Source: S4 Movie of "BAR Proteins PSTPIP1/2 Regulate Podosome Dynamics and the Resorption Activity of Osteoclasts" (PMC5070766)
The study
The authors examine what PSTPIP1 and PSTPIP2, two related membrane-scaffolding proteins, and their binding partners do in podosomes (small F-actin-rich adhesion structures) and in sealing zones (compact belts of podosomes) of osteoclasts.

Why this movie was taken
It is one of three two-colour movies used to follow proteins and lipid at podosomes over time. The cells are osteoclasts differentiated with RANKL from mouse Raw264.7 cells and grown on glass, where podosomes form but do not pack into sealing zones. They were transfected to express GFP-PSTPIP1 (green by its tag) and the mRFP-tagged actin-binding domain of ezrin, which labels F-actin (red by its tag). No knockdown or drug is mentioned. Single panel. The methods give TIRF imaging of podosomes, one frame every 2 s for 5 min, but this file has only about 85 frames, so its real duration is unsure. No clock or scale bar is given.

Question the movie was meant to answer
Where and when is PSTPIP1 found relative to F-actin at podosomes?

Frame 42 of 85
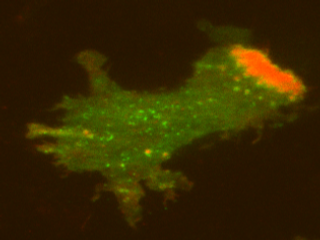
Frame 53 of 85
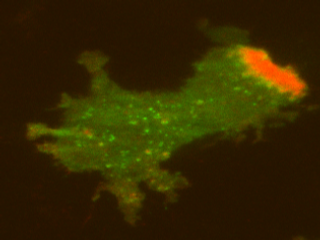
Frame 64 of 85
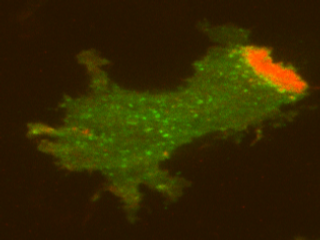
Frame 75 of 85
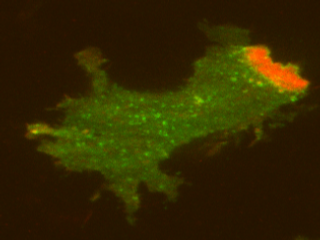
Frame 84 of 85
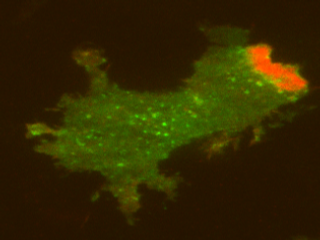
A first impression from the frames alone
A hot spot that builds PSTPIP1 and actin assemblies at least twice. Seen: a mixed PSTPIP1 and F-actin spot strengthens here at about frames 46-55 and is much less distinct by about 57-62. A PSTPIP1 cluster then gathers at nearly the same place from about 65, gains actin near 74-79, and declines by 84. The notes treat the later cluster as a single short-lived event. Inference: the membrane may keep a memory of the site, such as residual PSTPIP1, a lipid patch, an integrin contact or a feature of the glass, that lets actin be rebuilt there. Because PSTPIP1 outlasts actin at several other sites, leftover scaffold could be what primes the next round. Two rounds are too few to show a rhythm, and puncta could have drifted in by chance.

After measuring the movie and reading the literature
Actin returns onto a lingering PSTPIP1 spot
At one clean site in one osteoclast, a podosome's actin faded and was rebuilt on the same spot of PSTPIP1 protein, which stayed throughout, but only 1 or 2 of the 22 actin-bearing PSTPIP1 spots did this and nothing shows that the leftover protein caused it.

What is missing comes first. No test of cause was possible: the movie has no adhesion marker and no PSTPIP1 loss or mutant, and the other two podosome movies are too short. The priming idea came out without support where it could be tested. What follows rests on one clean site in one cell.

Podosomes are short-lived actin dots on a longer-lived adhesion platform. The first reader saw one spot that seemed to build PSTPIP1 and actin twice, and suggested the membrane remembers the site.

The observation holds, with a correction. At x 199.5, y 101, actin rises from about frame 36, peaks over 44-51 (35 units above local background), falls into the background range at 57-64 (7; the 95th centile of random positions is 8.7), then returns to 45 at 72-79. The two actin centroids differ by under 1 px. PSTPIP1 stays at 45 units in the gap and is one unbroken track from frame 35 to 84. So it does not gather afresh; actin comes back onto a spot that stayed. The second round is wider because a neighbouring spot joins it. Focus, drift and bleed-through do not explain the gap.

The memory idea fares less well. Of 49 long PSTPIP1 tracks, 22 show actin and 2 show two pulses; the second of these is unconvincing by eye. Against the same tracks shifted 6-15 px, two-pulse counts are 4 against 1.4 (p=0.03), 2 against 0.7 (p=0.11) or 1 against 0.5 (p=0.42), depending on threshold, and per completed first pulse there is no excess. Used PSTPIP1 spots do not regain actin significantly faster than spots with no earlier actin seen: 2 onsets in 489 frames against 8 in 1145, with a slightly higher rate only at the loosest threshold. With 1-4 onsets a modest effect could be missed.

The paper reports part of this: PSTPIP1 rises as actin falls and outlasts it, and its model ends in disassembly. I found no mention of regrowth, although its mean trace has a small unremarked actin rise at the PSTPIP1 peak. The phenomenon is known: in dendritic cells a persistent β2-integrin array hosts returning cores at about 17% of sites, and osteoclast cores on bone oscillate in place.

Verdict: a real single case of core re-formation with PSTPIP1 as the visible persisting part. Seen: PSTPIP1 persistence and actin return. Inferred: a shared adhesion platform. Untested: that PSTPIP1 causes the return. A longer movie with vinculin or integrin, and PSTPIP1 at native level, would settle it.

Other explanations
1. Slow oscillation of one podosome's actin that never fully disassembles, about 15%. For: actin oscillation in positionally stable cores, one component about 100 s, is published; the gap is short. Against: red falls to the background range at 57-64. A core that lifts out of the TIRF field could look the same; the bright green argues against it but does not exclude it.
2. Chance arrival of a new podosome at a used place, about 8%. For: lobe B is a new neighbour; two-pulse counts at 5 and 6 sd are within chance. Against: lobe A regrows within about 1 px on the same tracked spot.
3. PSTPIP1 remnant actively primes round 2 (the first reader's idea), about 10%, nested in the main explanation and not additive. For: in round 2 green is bright at 62-64 and red rises from about 65. Against: no significant excess of onsets at remnants and none per completed first pulse; PSTPIP1 knockdown makes sealing zones less dynamic, which fits a role in disassembly.
4. Focus, drift, bleed-through or bleaching: about 2%.
5. A feature of the glass: cannot be tested here.

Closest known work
Nearest: PMC4179490 (opened by keyword). Dendritic cells: β2 integrin and kindlin-3 are present before actin cores, outlast them and 'host multiple actin-core-formation events at the same or adjacent sites'; about 17±3% of sites (810 podosomes, six plaques) host a returning core. Same: persistent platform, transient actin, return at the same or an adjacent spot. Differs: integrin/kindlin, not PSTPIP1; dendritic cells, not osteoclasts. Left as new: a single case with PSTPIP1 as the persisting part.
PMC9255968 (opened by keyword): actin oscillations in stable cores of human osteoclast sealing zones, periods about 100, 25 and 7 s. Differs: on bone, cores persist; PSTPIP1 is not mentioned in the passages read.
PMC5070766 (source, opened): PSTPIP1 follows and outlasts actin; no re-use described.
PMC10202956 (not opened; summary only): podosome height oscillations and waves.

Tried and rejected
A third, earlier round at frames 11-18: 5 px away and its PSTPIP1 had faded before the next event.
A general re-use excess: significant only at the loosest threshold (a check at 5 sd; a check at 4.5 sd, p=0.03) and absent per completed first pulse.
Memory carried by leftover PSTPIP1: remnant onset rate lower at eight of ten settings, slightly and not significantly higher at two. My first draft wrongly said no higher at any. Limit: 12 of the 22 actin-positive tracks already had actin at their first frame, and some 'no actin before' tracks may have had it before the movie began.
Filopod base (59,132): green persists, but actin only dips (about 44 to 15) and returns, in a protrusion.
Repeat in S3/S5: none, too short.
A fixed lag of PSTPIP1 behind actin here: correlation at best 0.23 in round 1; cut off by the movie end in round 2.
Paper's strict order, actin first and PSTPIP1 later: in the mean of 15 events both rise together and PSTPIP1 falls later.

